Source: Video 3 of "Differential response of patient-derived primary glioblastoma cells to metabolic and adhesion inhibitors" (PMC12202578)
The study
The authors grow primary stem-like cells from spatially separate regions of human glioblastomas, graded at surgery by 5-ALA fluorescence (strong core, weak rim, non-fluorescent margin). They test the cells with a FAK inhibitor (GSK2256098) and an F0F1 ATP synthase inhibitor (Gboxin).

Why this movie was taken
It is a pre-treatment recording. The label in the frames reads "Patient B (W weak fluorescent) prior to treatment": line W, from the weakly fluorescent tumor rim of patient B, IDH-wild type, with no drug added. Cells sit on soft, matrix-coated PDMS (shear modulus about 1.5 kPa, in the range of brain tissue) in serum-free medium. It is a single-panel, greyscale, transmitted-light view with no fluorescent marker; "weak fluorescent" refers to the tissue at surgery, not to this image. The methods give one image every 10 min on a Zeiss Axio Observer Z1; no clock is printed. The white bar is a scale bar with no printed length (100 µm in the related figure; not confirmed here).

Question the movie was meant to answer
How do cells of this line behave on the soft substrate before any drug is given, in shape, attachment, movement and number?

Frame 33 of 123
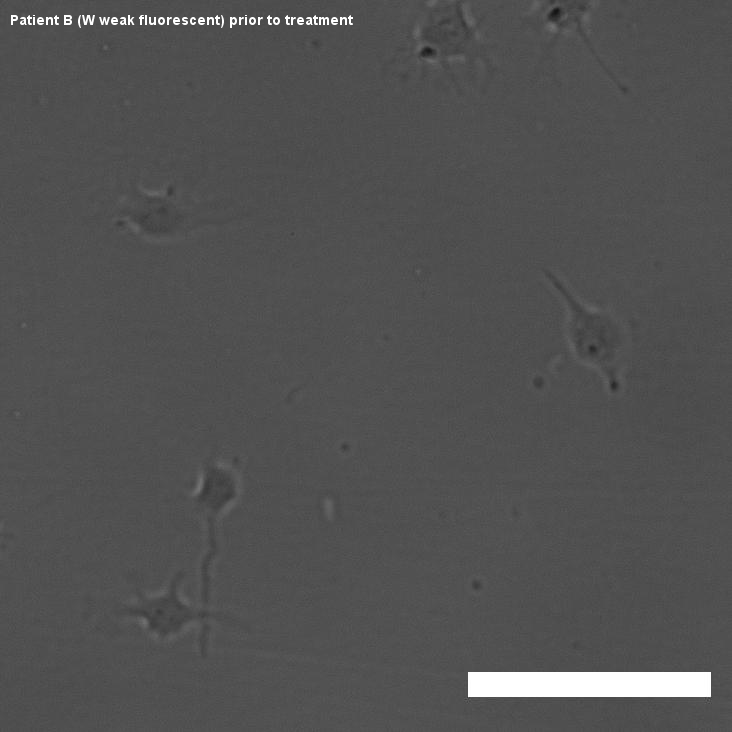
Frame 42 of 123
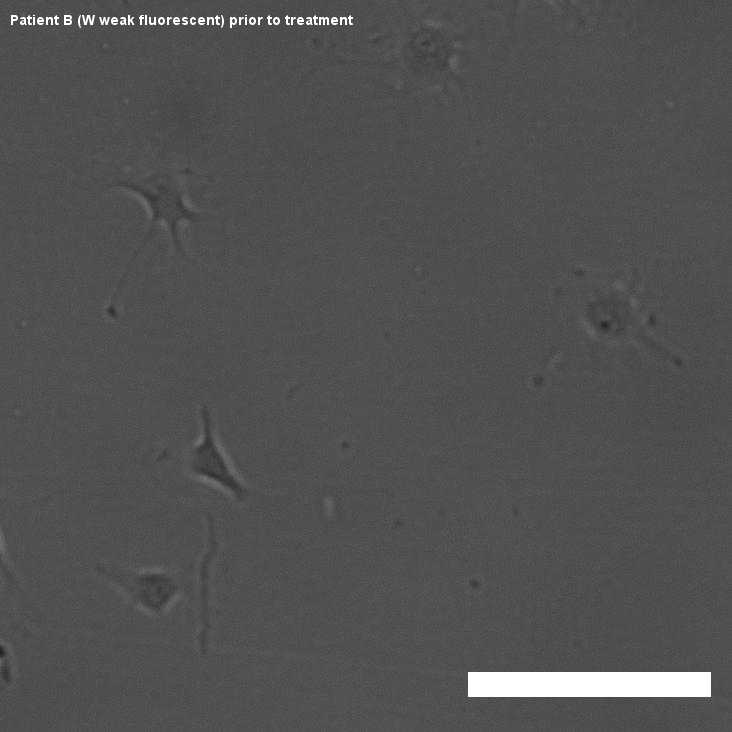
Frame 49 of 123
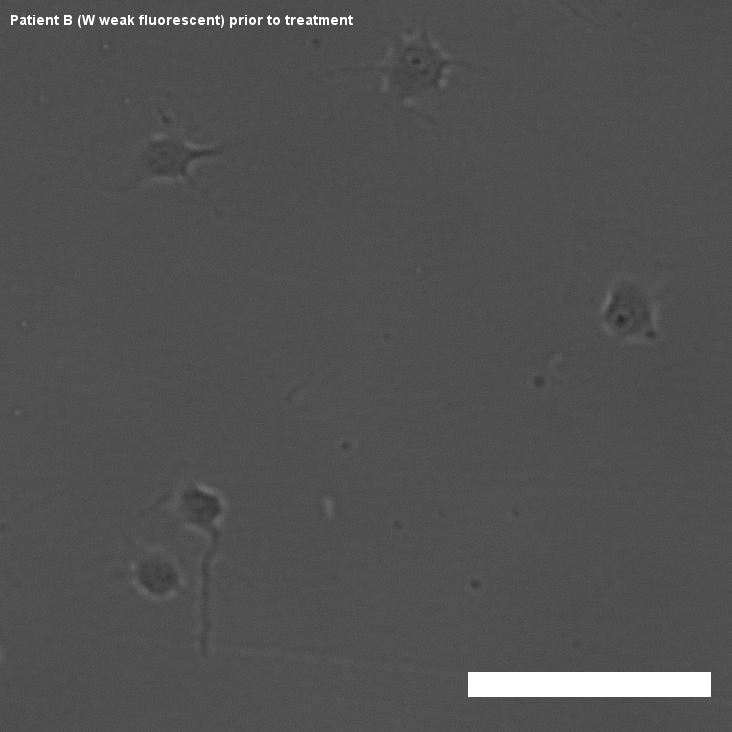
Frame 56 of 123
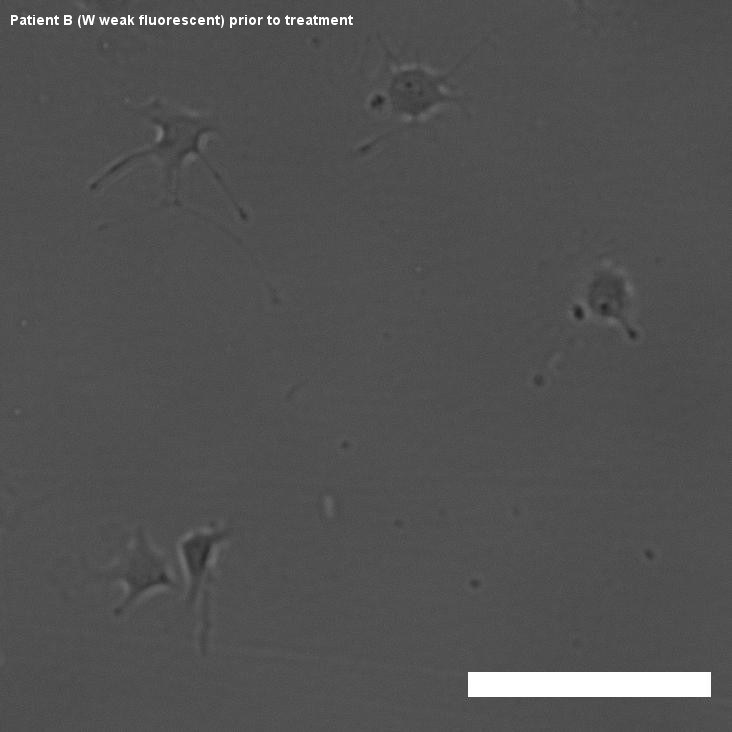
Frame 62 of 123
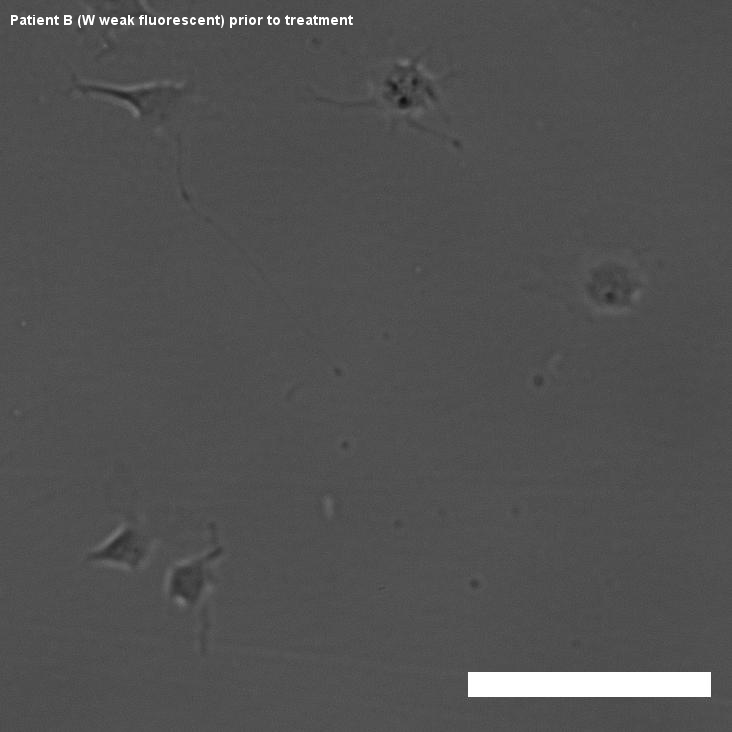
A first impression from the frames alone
Steady direction of travel survives repeated loss of visible polarity. Seen: over about 16 h the right-hand cell climbs toward the top edge and the top cell descends, each at a fairly even pace by eye, although both repeatedly become discs and replace arms within tens of minutes. Opposite directions and nearly fixed gel marks exclude stage drift. Near the end the right-hand cell's longest arm points backward along its path, so the longest arm does not mark the front. Inference: a polarity memory that outlasts the arms (nucleus-centrosome axis, rear contractility, retained adhesions) or an external cue may set direction. The summary reads slow travel as competing arms; persistence beneath arm turnover is a different reading. Two cells could do this by chance.

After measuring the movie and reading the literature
Two tumour cells hold course as arms change
In one film, two untreated brain-tumour cells crept in opposite directions for about 15 to 18 hours while the pattern of arms around them changed within about half an hour, but only one of the two moved independently of its arms and what holds the course was not tested.

Glioblastoma cells of line W on a brain-soft gel constantly put out and withdraw arms. The first reader saw two of them keep their direction regardless. What could not be tested comes first: nothing is labelled, no second W movie was offered, and single arms were not tracked, so the cause is open.

Seen: the right cell moved about 91 um in 20 h, the top cell about 103 um in 15.5 h, in opposite vertical directions. Ten-minute motion is noisy, but 95% and 100% of hourly steps went forward. Four of five tracked W cells are straighter than an uncorrelated walk at hourly steps, three of five at two-hour steps; D2 never convincingly. The gel drifted 11 px before frame 19 and then stood still. The right cell nevertheless curves from up-right to up-left and stops climbing near frame 110; its long backward arm appears only while it is stalled.

In both named cells the arm pattern falls to a correlation of 0.15 or less in 20-30 min, against 0.99 for a static mark and about 0.6 for a lasting tail. Low-arm frames do not reset the course. Whether direction is independent of arms is divided. In the right cell progress is the same with arms along or opposed. In the top cell arms do predict motion somewhat, progress is greater with arms along travel, and its net arm vector has a weak hour-long memory, though it still advances in 88% of intervals with arms opposed. Across five W cells, two show a weak arm-to-step link and three show none.

One visible clue to an internal axis is a dark inclusion that stays behind the right cell's body in 99-100% of frames. It lags the heading by about an hour and ignores the last sideways move, so it is more likely a follower of the rear than a steering device. It is strong in one of five cells.

The ordinary reading is a persistent walk. Simulations need about 4-8 h of persistence, overestimated because the cells were chosen for straightness. In the S1 movie two of four cells pass at hourly steps, none after correction.

The source paper uses the movie to show division; its three figures hold no track or arm data. Its earlier study treats motion as diffusive. A glioblastoma paper already states that persistence can exceed visible polarity, and RPE1 work links internal organisation to persistence. This is a small new case of a known kind.

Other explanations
1. Arms steer on average: forward-biased arms, or thin lamellae not resolved here, summed over hours (about 25%). For: in the top cell arms predict the next steps (cosine 0.16-0.18, p 0.013-0.039) and progress is greater with arms along travel (9.4 vs 6.0 px per 30 min, p=0.01); its net arm vector keeps a memory of 0.23 at 1 h. C has a weak link at one threshold (0.17, p=0.011), lost at a stricter one (0.10, p=0.11), where opposed arms even go with more travel (12.7 vs 8.3, p=0.02). Against: the top cell advanced in 88% of 30-min intervals with arms opposed (94% along); the right cell, D1 and D2 show no positive link.
2. Chance. Uncorrelated walk: rejected for both cells at 10-min to 2-h steps. Chance within a persistent walk is not rejected: simulated persistence of 4 or 8 h gives the right cell p=0.08, 0.19 and the top cell 0.012, 0.064; 2 h or less gives p<=0.025 and <=0.0035. The cells were picked for straightness, so persistence is overestimated.
3. External cue: gel texture, secreted factor, contact repulsion (about 15%). For: the pair closes from 149 um to 65 um and the right cell stalls when close; the top cell first appears beside another cell. Against: opposite directions in one field; the top cell continues past its neighbour. Not testable here.
4. Stage or gel drift (under 1%): excluded after frame 18.

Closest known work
Nearest: PMC13606977 (passages opened): glioblastoma GDC40 cells on fibronectin or laminin glass; persistence depends on how protrusive forces cancel and is not fully captured by protrusion descriptors; it states from earlier work that cells can keep direction when morphological polarity is weak or misaligned with movement. Same: the central idea, in glioblastoma. Left as new: only the instance, i.e. patient-derived cells on brain-soft gel, many hours, the arm-profile and heading clocks measured in the same cells, and one trailing inclusion.
PMC7415261 (passages opened): same group and lines on PDMS; motion called stochastic at 10 min and summarised by an effective diffusion coefficient, n>=100 cells. Differs: no persistence or arms. Right and top have MSD exponents 1.6 and 1.8 beyond 1 h, but D2 has 1.16, near diffusive; five cells in one field do not contradict the population result.
PMC8963884 (passages opened): RPE1; Nucleus-Golgi axis aligns with travel, persistence about 2.5 h, falling to 20 min when microtubule dynamics are perturbed. Same: internal organisation linked to persistence. Differs: protrusions align with movement there.
PMC9179490 (opening of abstract only): Dictyostelium centrosome rearward of nucleus. Prentice-Mott 2016 seen only as a reference title.

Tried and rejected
Energy-centroid tracking followed arms, discarded. Longest-arm mask picked up noise and halos, discarded for angular profiles in a 25-62 px ring with controls. MSD-fitted persistence times for right and top ran to hundreds of hours, not used; C gave 3.2 h, D1 3.7 h, D2 0.3 h. The right cell's negative 10-min arm-to-step cosine (-0.31; also -0.16 in D2) is not claimed as biology: body-shape bias in the ring centre could cause it. The inclusion as a steering device is rejected, since it lags heading. The dot-mark drift check failed (search hit its limit) and is ignored. Mutual attraction judged unlikely.

